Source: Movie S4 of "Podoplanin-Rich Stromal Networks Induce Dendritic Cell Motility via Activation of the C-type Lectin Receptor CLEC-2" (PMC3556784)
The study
The authors ask how dendritic cells (DCs) behave on the stromal cells that line their route to and within lymph nodes, and whether the DC receptor CLEC-2 and its stromal ligand podoplanin play a part. They use mice, tissue slices and cell culture.

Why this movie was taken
It belongs to the basic description of a 3D model of the lymph node stroma. Primary mouse lymph node fibroblastic reticular cells (FRCs), which form a long, branched scaffold, are seeded with bone-marrow-derived DCs (about 5 DCs per FRC) in a collagen/Matrigel gel at 37°C. The movie legend gives no genotype; both cell types are probably wild type, with no added ligand. It appears to be a single-panel, greyscale transmitted-light view, with no fluorescent marker. Frames are 90 s apart (28 frames, about 40 min). No scale bar or clock is visible.

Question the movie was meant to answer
What happens to the shape and position of DCs near a branch in the FRC scaffold?

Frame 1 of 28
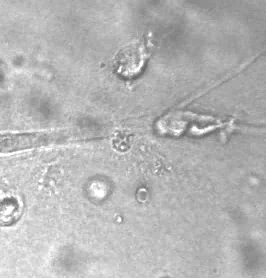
A fibroblastic reticular cell (FRC) is acting here as a track for dendritic cells (DCs). In lymph nodes, FRCs form a branching network that arriving DCs crawl along, and FRCs carry podoplanin, the ligand for CLEC-2 on DCs. Other work shows that contact with podoplanin-bearing FRCs makes DCs extend protrusions through CLEC-2 (PMC8325952), probably by lowering RhoA-driven contractility. Nothing in this unlabelled view reports those molecules; it tests whether a scaffold branch changes how a DC spreads and where it goes.

At the start, the trunk of the scaffold has a thick, smooth stretch that narrows toward the fork, where a much thinner strand continues from it. The thick part could be FRC body or a flattened DC lying on it. Two thin, straight processes diverge beyond, their straightness suggesting they are under tension. A refractile, elongated cell, probably a DC (possibly two pressed together), lies between these arms just outside the fork, since the upper arm can be followed faintly past the cell's blunt end toward the trunk. Its blunt end faces the trunk and its narrow, ruffled end follows the lower, outer arm. It is therefore polarised and aligned with the scaffold, though one frame cannot say which end leads. A second probable DC sits in the gel off the FRC, with a rounded body and one knobbly protrusion, so it too is polarised, without visible stromal contact. Several rounder cells or fragments nearby, including a small granular body beside the trunk, show no obvious protrusions; their identity and health are uncertain.

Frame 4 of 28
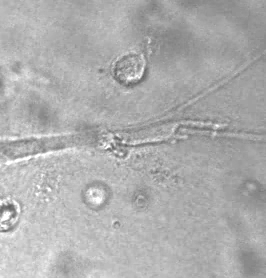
The DC at the fork spreads over the scaffold, changing within about 4.5 minutes from a thick, refractile body to a long, flattened cell roughly 1.5 times its starting length. It stays compact for the first 90 s, with two prongs along the outer arm, then thins abruptly as its blunt end advances toward the FRC trunk by about one and a half rounded-DC diameters. The outer prongs barely move, so the DC lengthens more than it travels. This probably reflects actin-driven protrusion with low contractility and continued adhesion at the far end, as CLEC-2–podoplanin signalling would favour, though neither is reported here. Its trunk-facing end is now a ruffled patch that has reached and passed the small granular body beside the trunk, so it overlaps that body without displacing it.

The DC occupies the space between the arms and now bridges it to the fork. The DC off the FRC instead rounds up and its protrusion fades, through retraction or defocus.

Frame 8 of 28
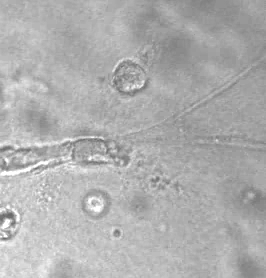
The DC turns its spreading into travel: it lets go of the outer arm, pulls its rear through the fork and gathers at the end of the FRC trunk. It is still stretched along the arm 90 s in, with faint, streaky protrusions reaching toward the trunk. Within the next 90 s the prongs are gone and the cell body sits compactly at the trunk end, so the rear released quickly, probably by loss of adhesion and actomyosin contraction. A tiny speck on the outer arm stays where the prongs had been and may be a remnant. The trunk-facing end is therefore the front. The granular body beside the fork now abuts the DC's rear and has not moved with it, so it is probably a separate cell or fragment.

The DC does not flow on over the trunk, because a sharp edge keeps its compact body apart from the thick trunk stretch. That stretch becomes active on its own: ruffles run along its margin, at first well clear of the fork DC, and by 6 minutes its far part is wrinkled and thickening. A second DC, already flattened along the trunk, would explain this best; ruffling of the FRC itself is the alternative.

Both FRC arms persist, so the scaffold survives the passage. The off-scaffold DC keeps extending a knobbly protrusion without comparable travel; its earlier fading was therefore not lasting retraction.

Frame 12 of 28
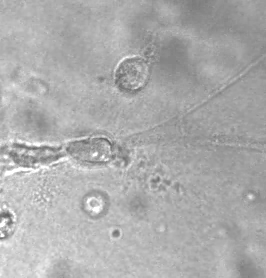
The fork DC meets another cell on the FRC trunk, probably a second DC that is rounding up from a flattened state, and its advance stops there. Over the first 90 s to 3 minutes the fork DC's front pushes about half a rounded-DC diameter farther along the trunk, while the trunk cell swells from a smooth sheath into a bulging, granular body. At 90 s the trunk cell also sends a short side protrusion into the gel near the contact, which is gone by the next frame, so it did not become a new front. A narrow waist lies between the two bodies.

The balance then shifts: the trunk cell's tip extends toward the fork, and the fork DC's edge gives back about a third of a diameter. By 6 minutes the trunk cell has lengthened and flattened again, while the fork DC is compact, tapering to a point at a sharp boundary. Two abutting DCs explain this better than one hourglass-shaped DC pinched by contraction, though without membrane labels the single-cell reading remains possible. Contact may be blocking each cell's front, but that is a guess.

The granular body beside the fork stays put. The off-scaffold DC keeps its protrusion without clear travel, so protruding alone does not move it.

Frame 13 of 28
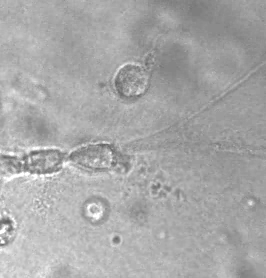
The DC material on the trunk contracts along its length without leaving the scaffold. Within 90 s the long, flattened trunk mass becomes a shorter, thicker, blunt-ended body, and a second narrowing appears on its far side, with granular material continuing along the trunk beyond. The waist nearest the fork sharpens but keeps its place, and the fork mass stays put as a teardrop pointing into it, so this is reshaping rather than travel; the whole field shifts together, which is not migration.

Cortical actomyosin contraction between adhesion points could produce this beaded outline. A waist that holds its position would also suit a local constraint from the gel or the FRC, or a border between adjacent DCs. The second narrowing makes a simple two-cell reading less certain, since the trunk material itself can pinch.

The off-scaffold DC stays rounded and its protrusion looks shorter, though part may have left focus. Both FRC arms remain intact.

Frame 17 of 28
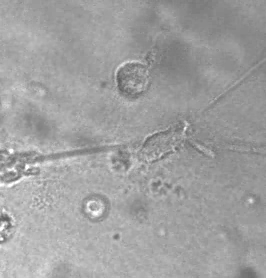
The material on the scaffold separates into two DC bodies that leave in opposite directions, which makes two abutting cells much the likeliest reading. The trunk DC goes faster: within 90 s it slides away from the fork by most of a rounded-DC diameter, exposing a smooth, narrow strand, probably the FRC trunk, and by 3 minutes it has almost left view. The exposed strand is several times thinner than the stretch the DC covered, so much of the trunk's earlier thickness was probably that cell. By 6 minutes ruffled, lobed material is back at that end, perhaps the same DC spreading backward.

The fork DC starts to withdraw at the same time. Its trunk-facing edge recedes by about half a diameter over the first 3 minutes while faint protrusions appear on its opposite side, and it then quickly elongates and moves off the trunk toward the arms. Its front and rear have therefore swapped since it entered the trunk. The new front splits: a bright, ruffled tip meets the upper arm by 4.5 minutes, and a rod-like protrusion points toward the lower arm by 6 minutes. It is probably probing both paths with competing actin-rich protrusions, neither yet dominant. Contact may have repolarised both cells, but one parting cannot separate that from chance.

The granular body stays behind as the DC leaves it, which confirms that it is separate from the cell. The off-scaffold DC barely moves.

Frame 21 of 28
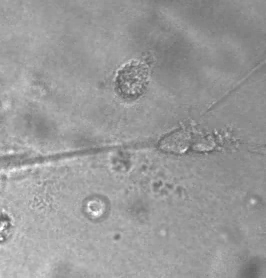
The fork DC tries the two FRC arms in turn, then both at once, before favouring the lower one. Within 90 s its bright tip has left the upper arm and the stubby rod is replaced by long, streaky protrusions along the lower arm. By 3 minutes its rear has been drawn up to the fork, and the cell forms a Y, with a thin extension on the upper arm again. Both extensions then shorten: the upper one crumples into a ruffled tuft and pulls back toward the body, while the lower side fills into a rounded lobe with a ruffled tip, separated from the rear body by a notch. DCs in forked microchannels likewise put protrusions into both branches, and withdraw the losing one through local RhoA-driven contraction (PMC7265309). A similar contest is probable here, with the lower side gaining cell mass, though the DC has not yet committed.

The strand behind the DC now runs about one rounded-DC diameter past the place where the upper arm used to join, and the arm's thin inner part is no longer seen. The DC may have drawn the two arms together, so the scaffold itself may have shifted; focus or the overlying cell could also hide the old join.

The trunk DC leaves view within about 4.5 minutes, so its return was brief, and it leaves the nearby trunk thin and unbroken. The granular body stays put. The off-scaffold DC's surface roughens, perhaps by ruffling or a focus change, but it does not travel.

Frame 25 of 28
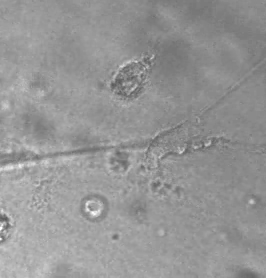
The fork DC gives up its lean toward the lower arm and spreads across the whole junction. The lower lobe is still round after 90 s, with the upper tuft already drawn back into the body; the lobe then drains into a narrow, beaded extension by 3 minutes while the body at the fork enlarges. A third protrusion grows from the rear corner into the gel: by 4.5 minutes it is a long stalk with a bright tip reaching the granular fragments below, and 90 s later it has shortened to a blunt stub. Meanwhile the body flattens into a thin sheet between the arms, and its upper edge is drawn out again along the upper arm.

Several actin-driven fronts coexist, and each grows and withdraws on a scale of minutes. In other settings DCs resolve such contests by contracting the losing protrusion locally (PMC7265309), so the quick loss of the stalk probably reflects local contraction or poor grip on the gel. The lower-arm extension lasts throughout, perhaps because the FRC offers better adhesion, but the upper one had to regrow, so contact with FRC does not by itself keep a protrusion alive.

The off-scaffold DC elongates slightly and its protrusion sharpens, without clear travel.

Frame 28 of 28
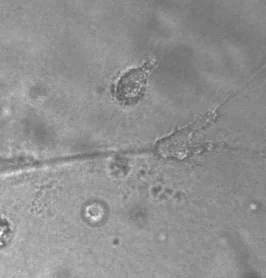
The fork DC briefly favours the upper FRC arm, then reaches along both again, so the movie ends with no path chosen. Within 90 s it drives a tapered protrusion well along the upper arm while the lower extension fades and the stub in the gel shrinks. By 3 minutes the stub is gone, the lower extension has nearly vanished, and most of the cell forms one body aligned with the upper arm. In the last 90 s that tip shortens and becomes ruffled, while a beaded extension reappears along the lower arm.

Actin assembly and retraction probably alternate between the arms, with membrane and cortex shared between them. Protrusions return to the FRC arms while the gel stub does not, consistent with better support on scaffold, but the lower one's rapid fading suggests that any such grip is easily released. Nothing here reports adhesion, CLEC-2 or contractility.

The off-scaffold DC keeps its knobbly protrusion and stays put, and the FRC remains unbroken.

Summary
In lymph nodes, FRCs form a branched network that DCs use as a track. In this gel, DCs on the FRC repeatedly change shape and move, probably through actin protrusion, reversible adhesion and actomyosin contraction, though none is labelled. A DC at the fork lengthens and flattens by about 4.5 min, then releases the outer arm and gathers at the trunk end by 7.5 min. There it meets a second cell, most likely a DC already flattened along the trunk, which ruffles from 7.5 min and rounds up by 12–15 min. The two abut at a narrow waist until 18 min, then part by 19.5 min in opposite directions. The trunk DC is gone by about 28.5 min, exposing a much thinner strand. The fork DC reverses, returns to the junction, forms a Y by about 27 min, spreads across both arms by 36 min, and still reaches along both at 40.5 min. A probable DC off the scaffold keeps a protrusion but barely travels.

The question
Near the branch, a DC switches between a compact body and a spread, multi-pronged cell whose extensions mostly follow the FRC arms. Its trunk-facing edge moves nearly three rounded-DC diameters onto the trunk and back, then holds near the junction while protrusions alternate between arms, without choosing one by the end. The movie answers clearly for shape (frames 4, 21, 25 and 28) and position (frames 6, 10, 17 and 28). The two abutting cells are not separately labelled, few cells are seen, and this movie compares no unbranched stretch. In another movie of the study, wild-type DCs also meet, part and shuttle along a straight FRC strand, so much of this behaviour does not need a branch; reaching along both arms at once does. CLEC-2-deficient DCs in a further movie stay as a mostly rounded cluster, but nothing here tests CLEC-2–podoplanin.

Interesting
1. Two DCs meet on the trunk and both reverse (frames 9–15). Contact may repolarise them, or they may part by chance. Confidence is high for two cells, low for repulsion. Differently labelled DCs, many collisions and an actin reporter would test it.

2. The fork DC keeps extensions in both arms without committing, while a stalk into the gel disappears within about 6 minutes (frames 23–27). In forked channels, DCs withdraw losing protrusions by microtubule-controlled, RhoA-driven contraction (PMC7265309). The FRC may also stabilise protrusions through adhesion, ligand or stiffness, but the upper-arm extension was lost and regrown too. Protrusion lifetimes on wild-type and podoplanin-deficient FRCs, with CLEC-2-deficient DCs, integrin blockade or a myosin reporter, would separate these.

3. The scaffold looks different after the DCs pass: the trunk becomes a thin strand, and the arms appear to join about one DC diameter farther out (frames 14–21). A DC sheathing the trunk probably left, and the fork DC may have drawn the arms together; FRC remodelling or focus may contribute. Confidence is high for the thin strand, low for the moved fork. Separate membrane labels in 3D imaging would decide, and FRC tension could be tested by laser cutting.

